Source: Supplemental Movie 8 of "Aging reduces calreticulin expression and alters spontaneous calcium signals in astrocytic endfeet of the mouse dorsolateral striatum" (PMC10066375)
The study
The authors image calcium in astrocytic endfeet (the astrocyte processes that ensheathe blood vessels) in acute brain slices of the dorsolateral striatum from C57BL/6J mice of different ages, and test which calcium sources feed these signals.

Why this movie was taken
It belongs to the mitochondrial calcium recordings. An AAV expresses the calcium sensor GCaMP6f targeted to mitochondria (mito7-GCaMP6f) in astrocytes; it is shown in grey/white, brighter when mitochondrial calcium rises. Red is DyLight 594 tomato lectin, which labels blood vessels. Single-panel confocal movie, 40x water objective, 3x zoom. Printed labels read "Spontaneous" at the start (normal aCSF) and "Zero Ca2+" at the end (aCSF without added CaCl2). Recorded at 1 frame per second; the printed clock runs from 0 to 200 s, but the two conditions may be excerpts of longer recordings joined together. Scale bar 15 µm. The mouse is probably young (3–4 months), inferred from the order of the movies.

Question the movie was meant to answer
How does the mitochondrial calcium signal beside blood vessels behave over time, and does it differ between normal and zero-calcium solution?

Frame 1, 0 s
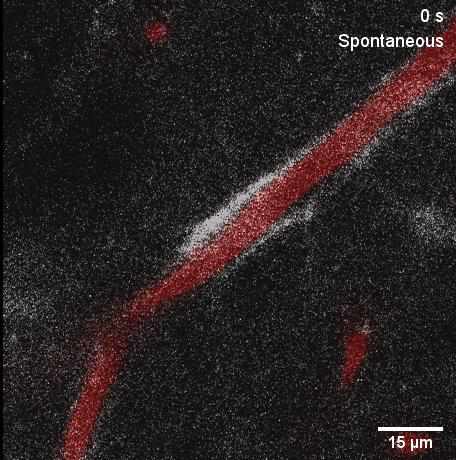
Astrocytes wrap this striatal microvessel with endfeet, whose mitochondria can take up calcium through the uniporter when calcium rises close to them, whether it is released from the ER or enters across the plasma membrane. Electron microscopy elsewhere shows endfeet packed with large mitochondria and ER, with almost twice the contact between them seen in perisynaptic processes [PMC7649784], so ER release is well placed to feed them. Mito7-GCaMP6f reports calcium in the mitochondrial matrix, while lectin marks the vessel, here about 5-7 µm across and so probably a capillary. By comparing normal aCSF with solution lacking added calcium, the experiment asks how much these signals depend on calcium from outside the cell.

In normal aCSF, the endfoot mitochondria already give a signal along both flanks of the vessel, strongest in a stretch of roughly 25-30 µm on one side and thinner and patchier on the opposite side. Sensor is therefore present in the perivascular processes, and the uneven signal suggests that mitochondrial content or calcium differs between endfoot territories. One frame cannot tell a calcium event under way from a region simply rich in mitochondria or sensor; only change over time will. Fainter patches away from the vessel are probably other astrocyte processes or somata, or endfeet of out-of-plane vessels.

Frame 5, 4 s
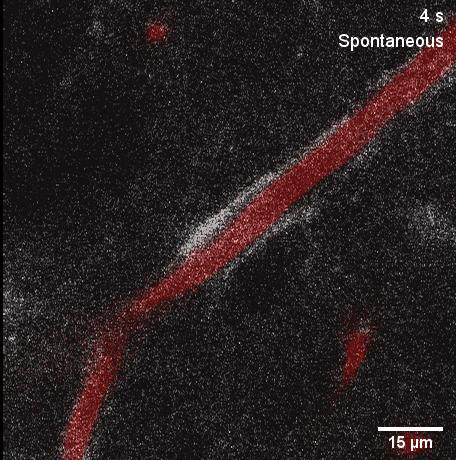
The endfoot mitochondria along the brightest flank are losing matrix calcium, as if the recording opened near the peak or on the falling side of an event. Mito7-GCaMP6f dims there over about 4 s, by roughly 30% in the part farther from the vessel's bend and less in the part nearer it, while the stretch still outshines its neighbours. Part of the initial brightness was therefore probably raised calcium, with the remainder reflecting resting calcium or a high density of mitochondria and sensor.

GCaMP6f releases calcium in under a few seconds, so a fall at this pace could follow matrix clearance once uptake slows, probably through sodium-calcium exchange, thought to be the main exit for mitochondrial calcium and abundant in astrocytes [PMC10478152]. The opposite lining, the far end of that flank and a rounded patch away from the vessel fade as well, so several compartments had probably been active just before the movie opens. The tissue background holds steady over these seconds, which argues against general bleaching. The lectin-marked vessel is a still image repeated in each frame, so it can report neither diameter nor focus. Later re-brightening would favour calcium.

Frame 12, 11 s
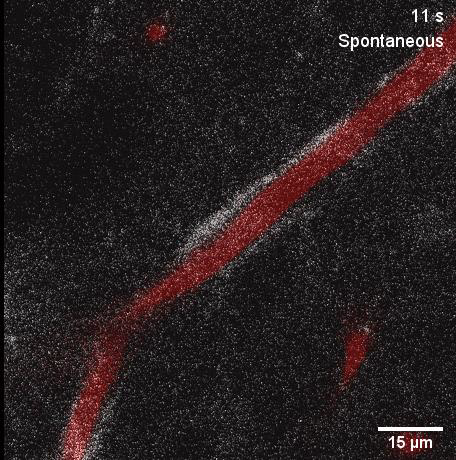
Endfoot mitochondria farther along the same flank, away from the bend, now begin to take up calcium while the first stretch is still clearing its own. The mito7-GCaMP6f signal in the original stretch keeps fading until about 10 s. Over the last 1-2 s a thin strip roughly 15 µm farther along brightens against the vessel wall, with perhaps a slight recovery in the first stretch at 11 s. The endfoot lining opposite and the diffuse patch away from the vessel dim.

These opposite changes, against a steady tissue background, make bleaching or a simple focus shift a poor explanation for the new rise and strengthen the calcium reading. Mitochondria along one vessel therefore do not rise and fall together. Local ER release or calcium entry probably feeds each group separately, in adjoining endfeet or in parts of one. No front visibly travels between the two stretches, so spread is unproven.

Beyond the bend, mitochondria of the vessel's lower limb also begin to load. Their signal climbs slowly from about 6-8 s over the inner lining and the lumen, only in the part away from the bend, and is clear by 11 s.

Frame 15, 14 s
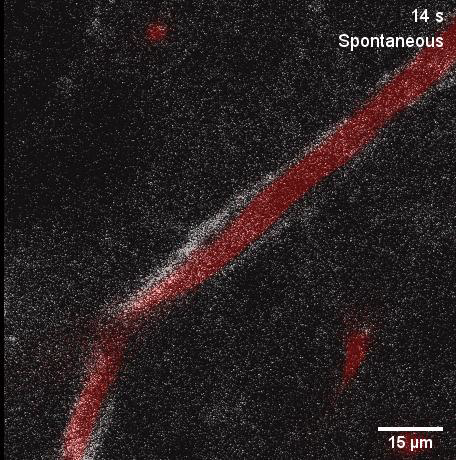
Endfoot mitochondria between the first stretch and the vessel's bend, quiet until now, take up calcium quickly. Mito7-GCaMP6f brightens only faintly there at 13 s, then strongly by 14 s along roughly 20 µm of the same flank. The signal also lies over the lectin-marked lumen near the bend, so the active endfoot probably curls over or under the narrow vessel rather than only lining its edge.

Such a steep rise suggests uptake from a brief, high calcium source close to the mitochondria, such as ER release or entry across the endfoot membrane; the movie cannot yet separate them. Meanwhile the farther strip that rose at about 10-11 s is fading, so its event lasted only a few seconds. The first stretch dims in its far part but brightens where it meets the new site. Neighbouring territories are thus active in turn, yet the new segment lights up almost together at 1 frame per second, leaving direction or spread between endfeet unresolved.

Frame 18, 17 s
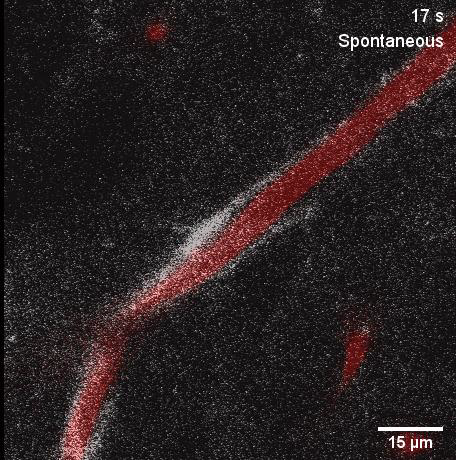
Endfoot mitochondria in the nearer half of the first stretch take up calcium again, beginning where it meets the segment near the bend. Mito7-GCaMP6f climbs there from 14 to 16 s and is still strong at 17 s, while the near-bend segment holds through about 17 s. The rise advances through this half over about 1.5 s, roughly 10 µm/s, and stops before the far half, which stays dim. This return, about 4 s after the low point, shows that much of the early fading was calcium leaving the matrix rather than bleaching, and that these mitochondria can reload within seconds. Calcium or IP3 spreading from the near-bend segment into the adjoining endfoot would fit this order.

Beyond the bend, lower-limb mitochondria keep loading. The outer lining joins the lumen and inner lining by 16-17 s, and the signal is moving toward the bend. Because this limb began to load well before the near-bend segment did, and at its far side, the near-bend event probably did not start it. The lining opposite the first stretch rises modestly, so spread around the vessel or separate local sources remain possible.

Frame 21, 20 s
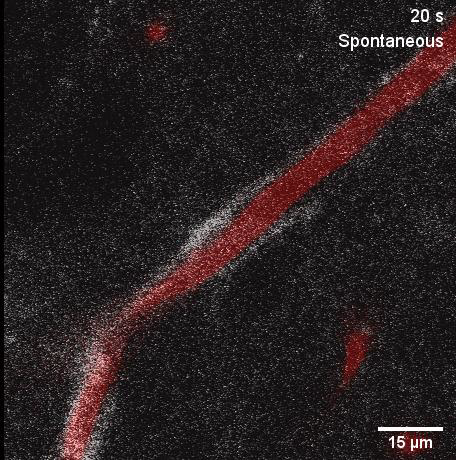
Endfoot mitochondria on the straight limb are now clearing matrix calcium while those just past the bend load up. Mito7-GCaMP6f fades steadily from 17 to 20 s in the near-bend segment and more slowly in the first stretch, which stays the brightest part of that flank. Meanwhile the signal grows along the outer side of the lower limb and over its lumen. Its rise has swept about 23 µm toward the bend in 4-5 s, roughly 5 µm/s, reaching the part nearest the bend by 18-20 s.

The near-bend and first-stretch groups have thus already peaked, while the lower limb is still rising. The lower limb brightened farther from the bend first and next to the bend last, which argues against a simple wave running outward from the near-bend site. A separate source in the lower-limb endfoot or beyond the field, perhaps local ER release or calcium entry, fits better, with calcium or IP3 then spreading along the endfoot. Delayed coupling or spread out of the focal plane remains possible. The near-bend signal loses half its rise in about 5 s, again suggesting that matrix calcium is exported soon after uptake slows.

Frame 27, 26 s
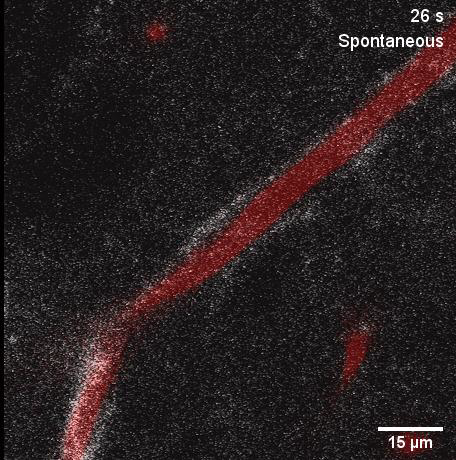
Endfoot mitochondria in the first stretch keep exporting matrix calcium, while those along the lower limb stay loaded. Mito7-GCaMP6f in the first stretch falls from 20 to 26 s to a thinner, patchier strip, and the near-bend segment, including signal over the lumen, fades back toward its quiet level. Just past the bend, the lower-limb signal strengthens until about 22-24 s and remains high at 26 s, some 18-20 s after this limb first began to rise at its far side.

This plateau outlasts the near-bend event, so the fall within about 5 s noted earlier does not apply to every territory. Longer or repeated calcium supply to the lower-limb endfoot could balance export, or export there may be slower; matrix signal alone cannot distinguish these. A small patch along the opposite flank, far up the straight limb, brightens at 26 s, possibly a new local uptake event, but one frame is too little to be sure.

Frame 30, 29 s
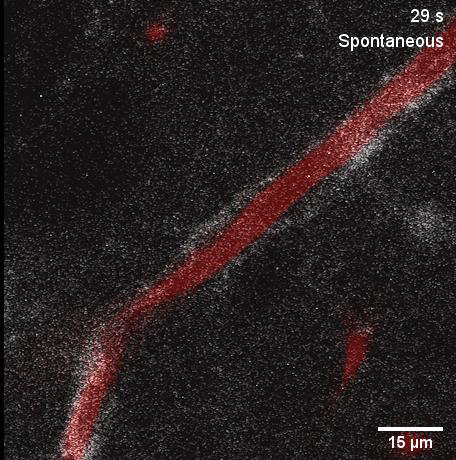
Endfoot mitochondria far up the straight limb are taking up calcium in a sustained event, confirming that the small rise at 26 s was real. Mito7-GCaMP6f strengthens there through 27 and 28 s, and by 29 s it extends roughly 25 µm along this flank and over the lumen, mostly away from the bend. This growth over 2-3 s is slower than the near-bend rise and could reflect calcium or IP3 spreading within the endfoot, or staggered local release.

About 20 µm from the vessel, a rounded region about 10 µm across brightens faintly at 28 s and clearly at 29 s. Its size suggests an astrocyte soma, and a faint band toward the endfoot may be their connecting process. The endfoot leads by about 2 s, so the signal may travel inward to the cell body, but no front is resolved and a shared out-of-plane source remains possible. The lower limb has been dimming slowly since about 25 s, so its plateau is ending.

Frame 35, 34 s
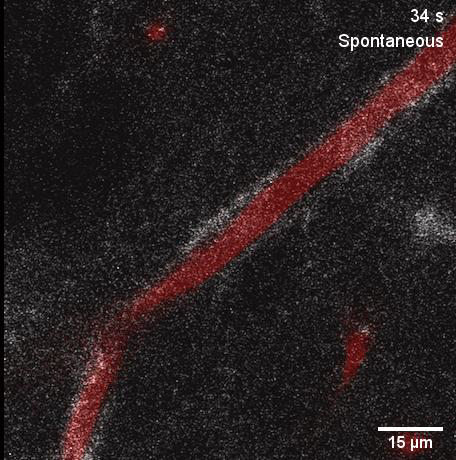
The mitochondria of the far endfoot are now exporting calcium, while those in the putative astrocyte soma load and peak later. Mito7-GCaMP6f along the far flank and over the lumen declines gradually from about 30 s, leaving a thin strip by 34 s. The rounded region instead brightens further to about 31-33 s and then dims only partly.

The soma thus trails the endfoot in both rise and peak, by roughly 2 s, which fits calcium or IP3 travelling inward. The faint band between them rose with the endfoot, ahead of the soma, and is still slightly raised at 34 s, which would suit a connecting process. However, it brightens by only a fifth and shows no moving front, so stray light from its bright neighbours could produce it and the link remains unproven. Slower mitochondrial uptake in the soma after a shared trigger could give the same lag.

Lower-limb mitochondria continue to lose matrix calcium, most clearly in the outer lining near the bend. The first stretch looks somewhat brighter at 34 s, possibly another reload, but this needs later support.

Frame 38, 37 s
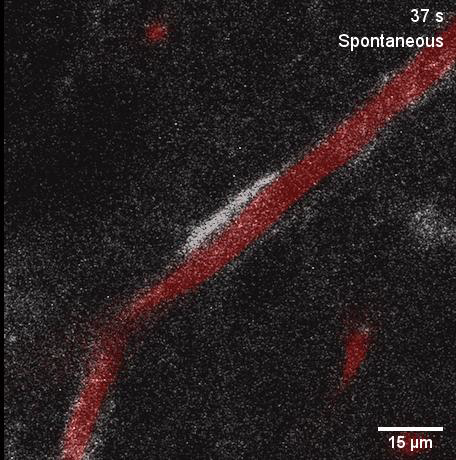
Endfoot mitochondria in the first stretch are reloading with calcium, confirming that the slight rise at 34 s was real. Mito7-GCaMP6f climbs over about 3 s, starting along the middle of the strip at about 35 s and reaching both ends 1-2 s later, so that nearly all of its 25 µm is bright by 37 s. Many parts of the stretch now sit at the display ceiling, so the true peak is probably higher.

This reload comes about 20 s after the last one, but this time the near-bend segment stays quiet and the rise begins away from it. The first stretch therefore does not need that neighbour to trigger it, and probably has its own recurring source, such as ER release or local calcium entry, from which calcium or IP3 spreads both ways. The rise stops sharply at both ends, perhaps at endfoot borders or where mitochondria thin out.

Meanwhile, mitochondria in the far endfoot, putative soma and lower limb keep losing calcium, so the rise is local.

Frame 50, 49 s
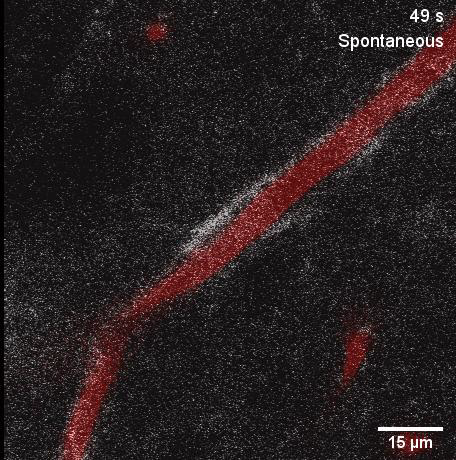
Endfoot mitochondria in the first stretch end their reload and export part of their matrix calcium. Mito7-GCaMP6f stays high until about 40 s, falls quickly to 43 s, and then hardly falls further, leaving a grainy strip at 49 s that still outshines its neighbours. The quick phase, with half the fall over in about 4 s, matches the unloading after the 17 s event. The raised level afterwards does not, because after 17 s the stretch emptied within 6-7 s. Lingering or repeated uptake, balanced against sodium-calcium exchange, probably holds it up.

A short band leaving the vessel at this stretch's bend-side end also brightens weakly by 38 s and fades over the next few seconds. It may be the astrocyte process that supplies the endfoot, and here it follows the endfoot by about a second, though glow from the bright stretch may add to it. The near-bend segment stays almost quiet, so this event remains largely within its own territory.

The putative soma fades into a faint patch by the mid-40s, and the lower limb has largely unloaded. By 49 s, the lining opposite the first stretch and, more clearly, farther up that flank look brighter, perhaps early uptake, which later frames must confirm.

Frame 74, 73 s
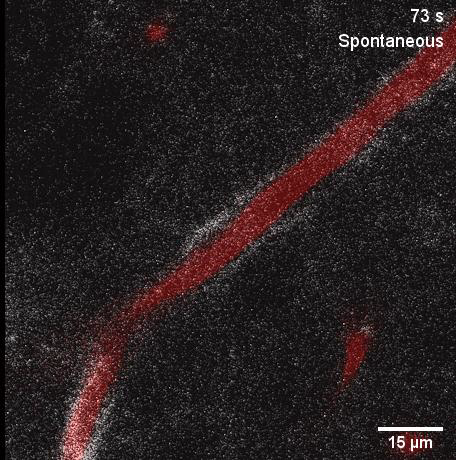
Lower-limb endfoot mitochondria begin a new round of calcium uptake after those in the first stretch have unloaded. From about 70 s mito7-GCaMP6f lights the inner lining and lumen away from the bend, and by 73 s it advances toward the bend, at roughly 6 µm/s. This repeats the order of the limb's earlier event almost 60 s later, with the near-bend segment quiet, which favours a recurring source at or beyond the far part of this endfoot.

Before that, the straight limb is busy. Around 51-56 s the lining opposite the first stretch, its short offshoot, the far endfoot and the far half of the first stretch all brighten modestly, so the small rise at 49 s was real. A sharper event follows. The probable process leaving the vessel at the first stretch's bend-side end lights by 60-61 s over about 15 µm, the lining farther up the flank rises almost with it, and the near half of the first stretch peaks at about 63 s, almost as bright as at 17 s, before falling by 69-73 s. Here the process leads its endfoot by 1-2 s, which would fit calcium or IP3 moving outward to the vessel. A shared trigger with faster uptake in the process would look the same.

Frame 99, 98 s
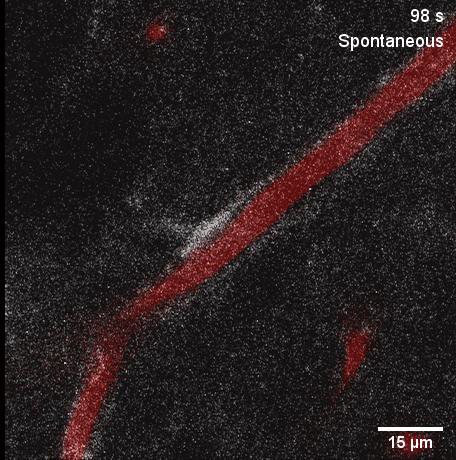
Mitochondria in the process joining the first stretch load before those in its endfoot, giving the clearest sign so far of a signal travelling outward to the vessel. Mito7-GCaMP6f first lights a small patch at the outer end of this process at 92-93 s, then the roughly 15 µm branch by 94 s, while the endfoot is little changed. By 98 s the endfoot is bright, most strongly where the branch meets it, as the branch dims. The rise covers some 17 µm in about 2 s, near 10 µm/s, and enters the endfoot 1-2 s later, as at 60-63 s. Calcium or IP3 probably spreads along the process, although graded uptake speeds after a shared trigger could give the same order. This endfoot may thus also be driven by its parent astrocyte, not only by the local source proposed earlier.

Lower-limb mitochondria complete their second event. The rise reaches the bend by about 75-77 s, stays high to about 81 s, then falls by 90-98 s, losing half its height in about 10 s, more slowly than the straight-limb territories. It again starts away from the bend and arrives there later, favouring spread within this endfoot.

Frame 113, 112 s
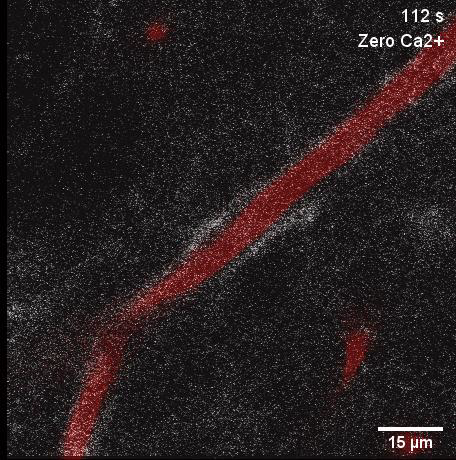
Endfoot mitochondria can still take up calcium in the zero-calcium segment. The lining opposite the first stretch brightens from about 108 s at its end toward the bend, and the rise moves away from the bend along roughly 24 µm by 110-112 s, about 8 µm/s, until the far end and its short offshoot are brightest. A front at this pace suggests calcium or IP3 spreading within the endfoot. If the solution had fully exchanged, the rise favours an internal supply, such as ER release passed to nearby mitochondria. However, residual calcium could still permit entry, and the label does not say how long the slice had been in this solution.

The first stretch dims abruptly as the label changes at 100 s, its branch is suddenly faint, and the putative soma is suddenly brighter. Such opposite one-second jumps mark a join between two excerpts rather than export or uptake, so time missing between them is unknown. After the join the soma stays near its new level, and the first stretch fades gradually from 100 to 112 s, so its mitochondria are probably exporting calcium. The near-bend segment brightens slightly and slowly.

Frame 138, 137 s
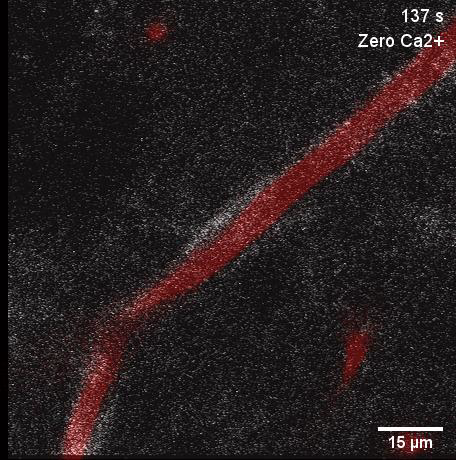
Endfoot mitochondria in the zero-calcium segment still take up calcium, on the straight limb in short, modest events that stay local. The lining opposite the first stretch has lost most of its mito7-GCaMP6f signal by 115-116 s, so the rise at 112 s was brief. A strip on the first stretch's flank, farther from the bend, brightens from about 122 s, is clearest at 125-126 s and fades by 130 s. As it fades, the far end of the straight limb lights over the lumen and weakly along the opposite flank, peaks at 128-129 s and dims by 133-135 s. Two sites firing in turn could mean coupling, but separate sources are as likely.

From about 132 s, lower-limb mitochondria begin to load as well, again over the lumen and inner lining away from the bend, while the part near the bend has barely changed by 137 s. This limb therefore starts from the same side in both solutions.

If the solution has fully exchanged, such repeated uptake favours ER release, although residual calcium entry remains possible. The first stretch keeps a moderate signal, slightly stronger at 137 s, without the large reloads seen in normal aCSF. That could mean calcium entry normally sustains or amplifies them, but about 37 s is too short to conclude this.

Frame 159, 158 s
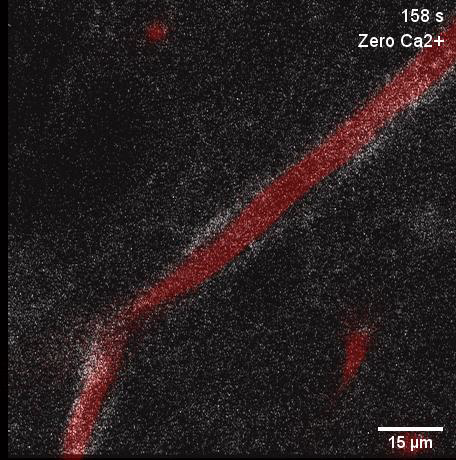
Mitochondria in the lower-limb endfoot load calcium in a sustained event despite the zero-calcium label. After the start away from the bend at 132-137 s, mito7-GCaMP6f rises over the lumen just past the bend, clearly by 144 s, peaks at about 153-155 s and remains high at 158 s, with the outer lining following. The order is the same as in normal aCSF, but the rise near the bend takes about 17 s instead of about 6 s, and it peaks somewhat lower. Weaker or slower calcium supply could explain this, since ER stores may refill less well without outside calcium. One event cannot establish that.

On the straight limb, a strip farther along the first stretch's flank brightens briefly around 151 s and fades by 154 s. From 154 s the far endfoot loads along the opposite flank and over the lumen. This resembles the order seen at 125-129 s, modestly favouring coupling. However, in normal aCSF the strip's events at 11 and 62 s were not followed this way, so chance remains likely. The first stretch slowly dims without a large reload.

Recurring uptake nearly 60 s into this segment fits ER release, but residual entry remains possible.

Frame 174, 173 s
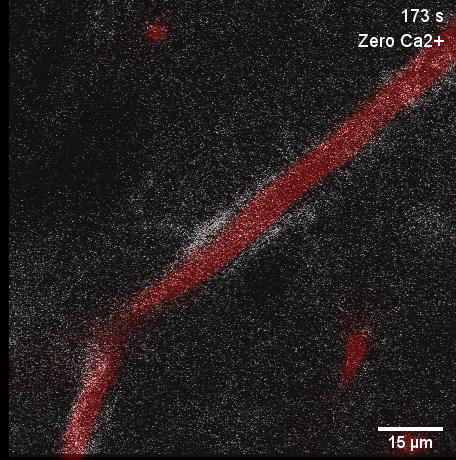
Mitochondria in the process joining the first stretch again load before those in its endfoot, now under the zero-calcium label. Mito7-GCaMP6f in this branch is faint at 163 s, brightest at 167-168 s and fading by 171-173 s, when the endfoot brightens beside the vessel. The order repeats that at 60-63 and 94-98 s and supports calcium or IP3 reaching the endfoot along the process, with ER release a likely source. The lag is longer, though, about 6 s instead of 1-2 s, so the process may have primed the endfoot rather than driven it directly. Slower endfoot uptake after a shared trigger remains possible, as does residual calcium entry.

The endfoot signal is still climbing at 173 s, so the absence of a large reload earlier in this segment partly reflected a short wait. The opposite lining and its short offshoot begin to rise at 172-173 s, so the two flanks may share a signal.

Lower-limb mitochondria near the bend unload gradually after about 158 s, while those away from it hold until about 165 s before falling. The far endfoot fades from about 160 s, so both events were transient.

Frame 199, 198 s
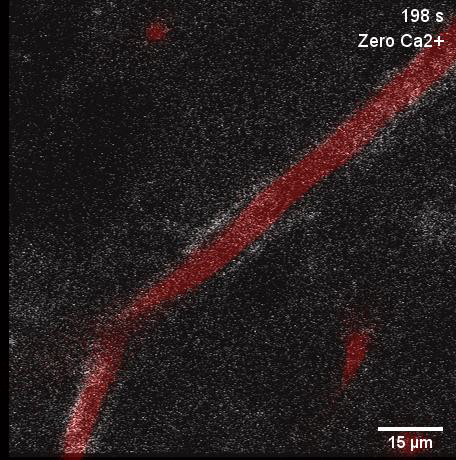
Endfoot mitochondria on both flanks take up calcium in repeated pulses, then unload by 198 s, still under the zero-calcium label. In the first stretch, mito7-GCaMP6f spreads from the branch end to about 25-30 µm of the flank within about 2 s, peaking near the branch at 175-176 s and at the far end at 177 s. This extends the branch-to-endfoot order, fitting calcium or IP3 spreading outward. The reload is substantial, though it does not match the brightest one in normal aCSF, and the half near the branch brightens again around 184 and 189 s.

The opposite lining gives three pulses, at about 176, 181 and 191 s. The first comes with the first stretch, which suggests a shared signal. In the second and third, the rise runs away from the bend, reaching the offshoot about 2 s later at roughly 8 µm/s, the same direction as at 108-112 s. That repeated start suggests one preferred release site. The putative soma rises to a peak around 186 s, with no proven link.

From about 194 s, lower-limb mitochondria away from the bend begin to load again. Such vigorous uptake over 80 s into this segment favours ER supply; incomplete exchange or trace calcium entry remains possible.

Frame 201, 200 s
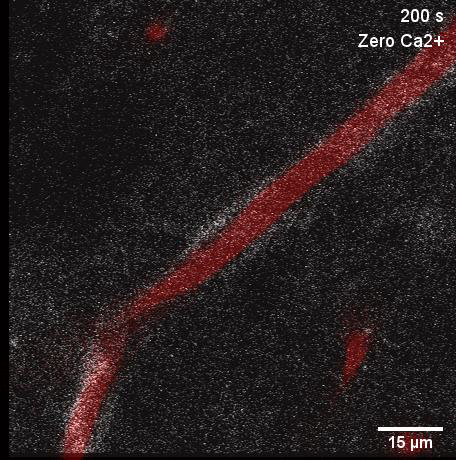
Lower-limb endfoot mitochondria are loading calcium as the recording ends, in their second event of the zero-calcium segment. The mito7-GCaMP6f signal, already raised over the lumen and outer lining away from the bend at 198 s, strengthens and reaches closer to the bend by 199-200 s, and the inner lining rises too. The limb thus starts away from the bend in all four of its events, which fits a fixed source there or beyond the field, with calcium or IP3 spreading along the endfoot. The peak may lie beyond the movie.

The first stretch keeps only a moderate signal and the opposite lining stays dim, so the rise is local. This event starts about 60 s after the previous one, much the same interval as between the two in normal aCSF, so an internal store, probably ER, can apparently still pace and supply these mitochondria. Overall, lacking added calcium does not abolish uptake here, but incomplete exchange and the short sample leave any change in rate or size unsettled.

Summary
Astrocytic endfeet line this striatal microvessel, and their mitochondria take up calcium when it rises close by, then export it over seconds. Neighbouring territories mostly do this at different times. In normal aCSF, the first stretch on the straight limb unloads from 0 s and reloads at about 14-17, 34-40, 61-63 and 94-98 s. A segment near the bend loads at 13-15 s. The lower limb loads slowly from 6-8 s, staying high to 26 s, and again at 70-81 s, each time from its far part toward the bend. The far endfoot and a putative soma load around 26-32 s.

In the zero-calcium segment, modest events on the straight limb (108-129 s) precede a slow lower-limb event (132-165 s), a substantial first-stretch reload (172-177 s), three pulses opposite it (about 176, 181 and 191 s), and a new lower-limb rise from 194 s. Local ER release probably feeds many of these events, with spread at roughly 5-10 µm/s along endfeet and processes. The lectin-marked vessel is a still image, so vessel diameter cannot be judged.

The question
The movie answers partly. Mitochondrial calcium beside the vessel clearly fluctuates repeatedly, locally and out of step: the lower limb is loaded at 22 s, whereas the first stretch dominates at 37 s. Uptake continues under the zero-calcium label (112, 155, 177 and 200 s), so calcium added to the bath is not strictly required over this period, if exchange was complete.

Whether rate or size changes is unsettled. Lower-limb events start about 58 s apart in normal aCSF and 62 s apart in zero calcium. The completed zero-calcium one is roughly a quarter to a third smaller and rises more slowly, and the first stretch peaks lower, but the opposite lining is more active than before. One vessel, about 100 s per condition, excerpts joined at 100 s with unknown time between them, and display saturation of the brightest events prevent a firm comparison. Bleaching looks negligible.

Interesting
1. The lower-limb endfoot loads from its far part toward the bend in all four events, at about 5-6 µm/s in normal aCSF, and restarts about every 60 s in each solution. A fixed pacemaker site, there or beyond the field, may set this rhythm from ER stores. Confidence is high for the order, low for the rhythm, with one interval per condition. Longer recordings with ER imaging and IP3-receptor block would test it.

2. The putative process loads before its endfoot at 60-63, 94-98 and 165-173 s, so the parent astrocyte may send calcium or IP3 outward. Confidence is moderate: a front is measurable at 92-96 s, but the lead varies from 1-2 to about 6 s, and at 37 s the endfoot led. Faster imaging with a cytosolic sensor, plus local IP3 uncaging in the process, would test it.

3. Matrix unloading differs by territory. Half the signal is lost in 3-5 s along most of the straight limb but in 8-15 s along the lower limb. Territories may differ in sodium-calcium exchange or in lingering cytosolic supply. Confidence is moderate for the difference, low for the cause. Simultaneous cytosolic and matrix imaging with NCLX knockdown would test it.

